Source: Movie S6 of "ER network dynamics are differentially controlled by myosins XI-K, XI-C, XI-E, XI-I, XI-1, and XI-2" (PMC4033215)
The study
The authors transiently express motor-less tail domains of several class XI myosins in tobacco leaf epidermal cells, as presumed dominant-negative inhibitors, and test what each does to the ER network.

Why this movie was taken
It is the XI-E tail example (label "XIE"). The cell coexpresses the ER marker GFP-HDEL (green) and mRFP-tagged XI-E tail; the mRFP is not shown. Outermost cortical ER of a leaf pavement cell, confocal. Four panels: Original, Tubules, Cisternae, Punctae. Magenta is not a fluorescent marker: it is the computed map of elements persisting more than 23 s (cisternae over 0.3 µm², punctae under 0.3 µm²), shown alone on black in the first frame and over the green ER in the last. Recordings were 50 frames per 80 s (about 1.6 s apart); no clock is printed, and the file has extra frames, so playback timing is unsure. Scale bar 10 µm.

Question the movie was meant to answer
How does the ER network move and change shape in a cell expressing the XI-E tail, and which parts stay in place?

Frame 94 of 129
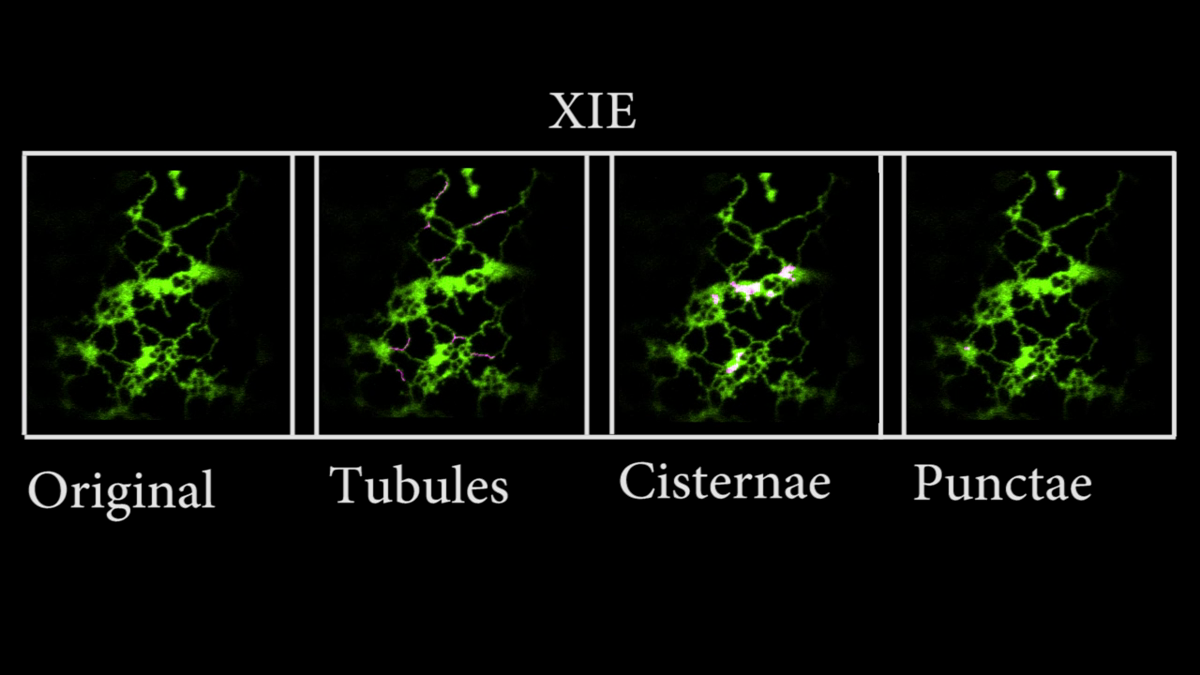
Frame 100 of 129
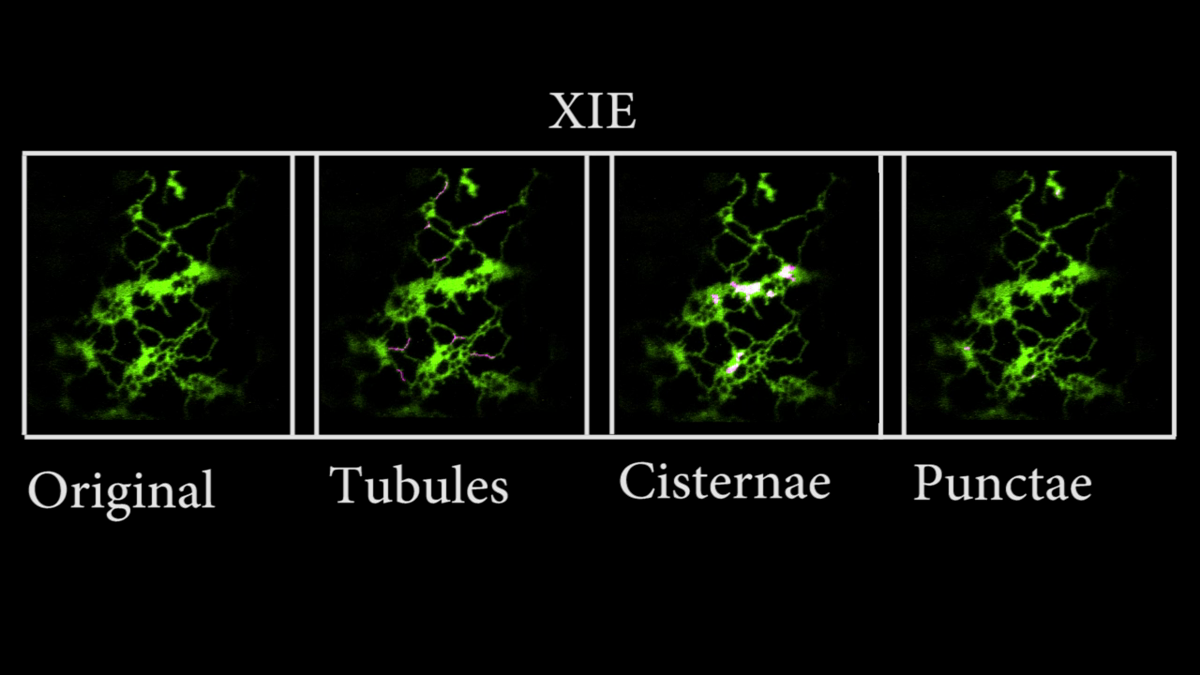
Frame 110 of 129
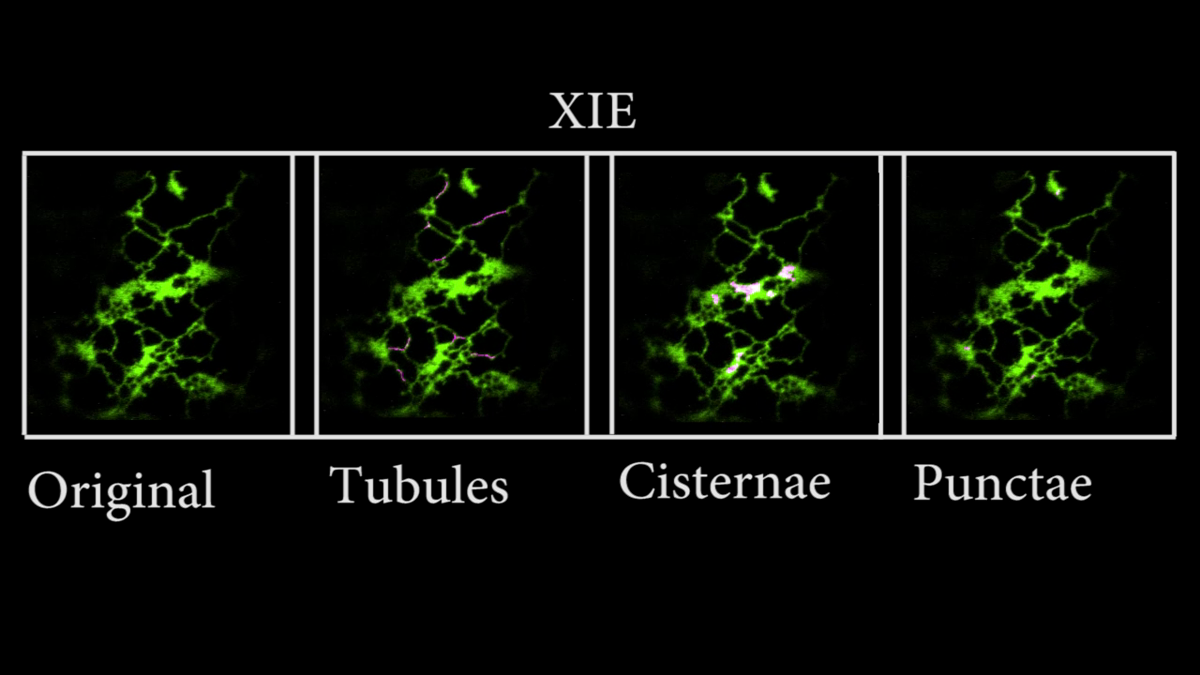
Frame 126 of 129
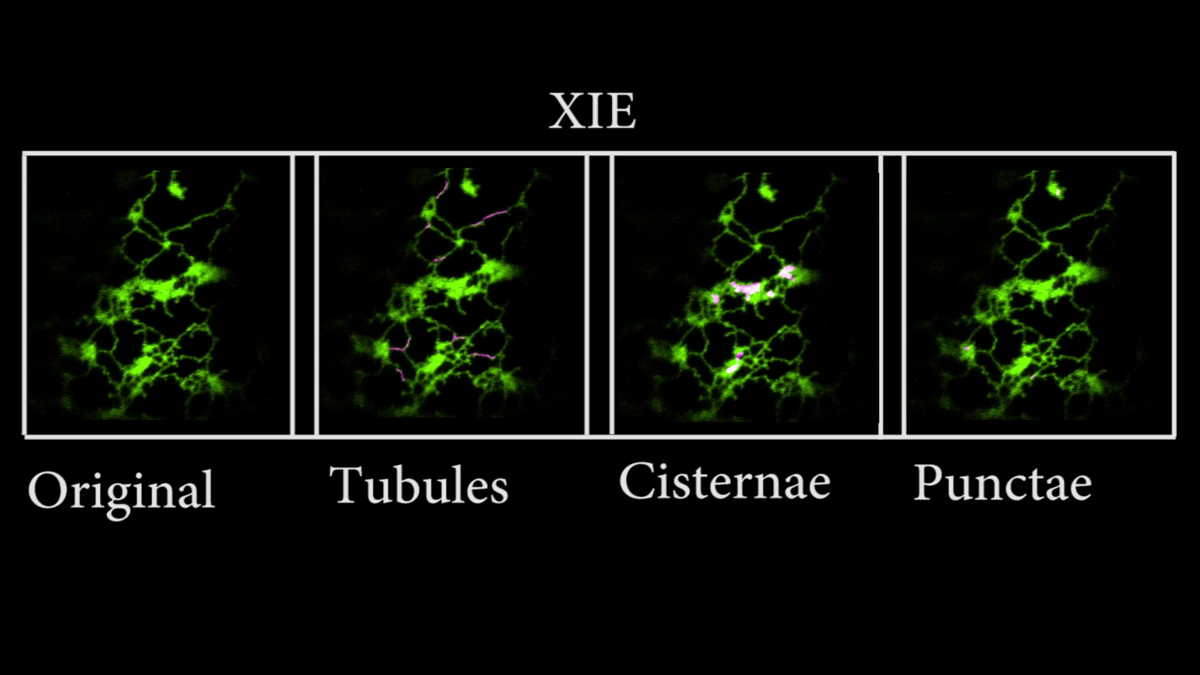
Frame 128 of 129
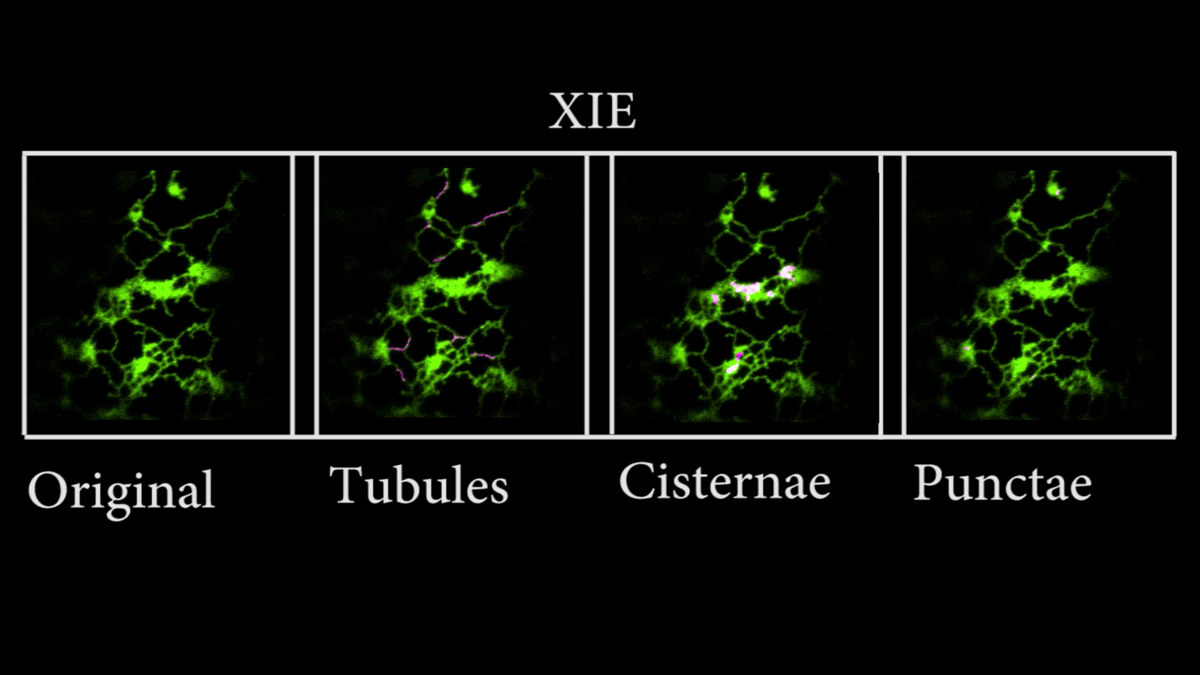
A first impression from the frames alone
A tubule slides away and leaves a side stub whose tip stays on the old kink. The kink was present from the start, and when the parent tubule moves off it a short stub about 1 µm long appears, with its tip at the old place. This reads as a natural pulling test: the kink was a point attachment, and the ER was drawn into a new branch instead of detaching. It suggests that kinks in ER tubules can report hidden attachment points and that a three-way junction can be made by sliding away from a tether, with no growing tip and no fusion. In other work, ER to plasma membrane contact proteins mark stable spots on the cortical ER. Fixed tip and moving base are seen; the tether is inference.

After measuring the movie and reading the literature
A fixed point turns a bent ER tubule Y-shaped
In one tobacco leaf cell, a bent membrane tubule moved off sideways by about a micrometre once while the point of the bend stayed almost where it was, so the bend became a short side branch, as would be expected if that point were held in place.

This rests on one event in one cell. No exact repeat was identified in five other movies of the paper. The tests that would show a tether (a marker at the bend, laser cutting, depth images) cannot be run on this film, and a comparison with how still other points in the same cell are gave no output.

The endoplasmic reticulum in the outer cytoplasm of a leaf cell is a net of fine tubules that keeps rearranging. The first reader saw one tubule move aside and leave a short side branch whose tip stayed on an old bend. That is in the pixels. The film holds 50 unique images with no drift that matters. The bend is at one site from the first image; the tubule then swings right over about 6-8 s and a stub remains to the end. The parent moves 0.95 µm at the height of the bend, the tip 0.06 µm. The tip-to-parent distance rises from 0.37 to 1.34 µm.

Several measurements soften the story. A small nub flickered there earlier, once as long as 0.9 µm. The tip crept about 0.3 µm over the preceding minute, covarying weakly with the parent. The tip's distance from a straight line between the parent's ends hardly changed, so the tubule straightened rather than slid away bodily.

The simplest reading is that something holds one spot, loosely, and the V of the bend becomes a Y as the rest straightens. The holder, the tension and the absence of fusion are inference. The main rival is a short blind branch already lying along the parent. Outward growth does not fit a still tip and a moving base.

No effect of the XI-E tail can be claimed. A stub left by a withdrawing mesh edge appears in one control cell, and another in one XI-A cell keeps its tip within about 1 px for 25 images. Neither began as a kink, and one tracking measure of the control tip scattered widely.

The source paper discusses possible anchors and lateral sliding but, in what was read, not this event. Its XI-E figures show stills, persistence maps and counts, and the maps leave the site unmarked. A review has static contact sites, sliding junctions and blind-ended tubules; SYT1 marks stable spots; in animal cells sustained curvature may reflect contact sites. The ingredients are known. What is left is the sequence from bend to stub, seen once, and the two 2009 papers most likely to describe it were not opened.

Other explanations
1. A pre-existing short blind branch lying along the parent, exposed when the parent moved, with its tip slowed by drag or by its own attachment. For: nub already present in early frames, 0.91 µm in frame 1. Against: tip-to-parent distance rises about 1 µm as the parent shifts. About 28%; overlaps with the favoured reading. Not separable here.
2. The tip is where a tubule leaves the focal plane. For: single plane, no z data. Against: sharp fall to background. About 8%; a vertical tubule would itself pin the point.
3. A stub growing outward by a moving tip. Against: tip stationary, base moves. About 2%.
4. Drift, duplicate frames, scaling or skeleton artefact. Against: duplicates removed, drift at most 0.1 px, seen in raw pixels. About 2%.
5. (Separate question) an effect of the XI-E tail. Not supported: related stubs occur in control and XI-A; one event in one cell cannot test it.

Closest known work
Nearest opened: PMC5216105 (passages), review of plant ER geometry citing this source's data. Same: static elements that can be plasma membrane contact sites, lateral sliding at connection points forming three-way junctions, more blind-end persistent tubules with XI-K and XI-1 tails. Differs: no bend becoming a side branch in the passages read. What is left as new is only this sequence, seen once.
PMC4033215 (opened): source; anchor sites and lateral sliding, no such event seen.
PMC5100027 (passages): SYT1 on stable spots along stationary ER; loss makes ER more dynamic with about 70% fewer three-way junctions. Plausible tether, no pulling-out event.
PMC8355327 (passages): animal cells; about 18% of tubules have sustained curvature, which the authors say may reflect long-lived contact sites. Nearest to 'kinks report attachments'; no stub formation.
PMC10339789 (passages): theory of ER shape; no pinned-bend case in the passages.
PMC5853952 (passages): in plasmolysis, tubular ER stays attached to the plasma membrane-wall interface as the protoplast withdraws; a large, induced analogue.
Not opened: Sparkes et al. 2009a,b, cited by the source for anchor sites and the likeliest place for an earlier description. PMC4256883 (Hamada 2014) could not be opened.

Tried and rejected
Automatic search for new free ends by skeleton tracking found this event (135,332; start at unique frame 40), but most other hits inspected were spurs on bright patches or passing tubules, and its 'tip bright before' label was too permissive in dense networks; its counts are not used as rates. Montages left two clear relatives. S2 (XI-A): tip stays within y 255-257, x 112-114 for 25 images; base withdrawal seen by eye, not measured. S1 (control): half-maximum tracking scattered over x 168-175, so this tip is NOT shown fixed by that measure; only the skeleton track (SD 0.6 px) and the eye say so. One S5 candidate was ordinary retraction of a long tubule. Partial-update frames in S1 and S2 were removed. Comparison with other nodes in the same film, and base edges in S1 and S2: script returned nothing, so no result. Chord test: parent straightened, which narrows 'slides away' to 'straightens'.

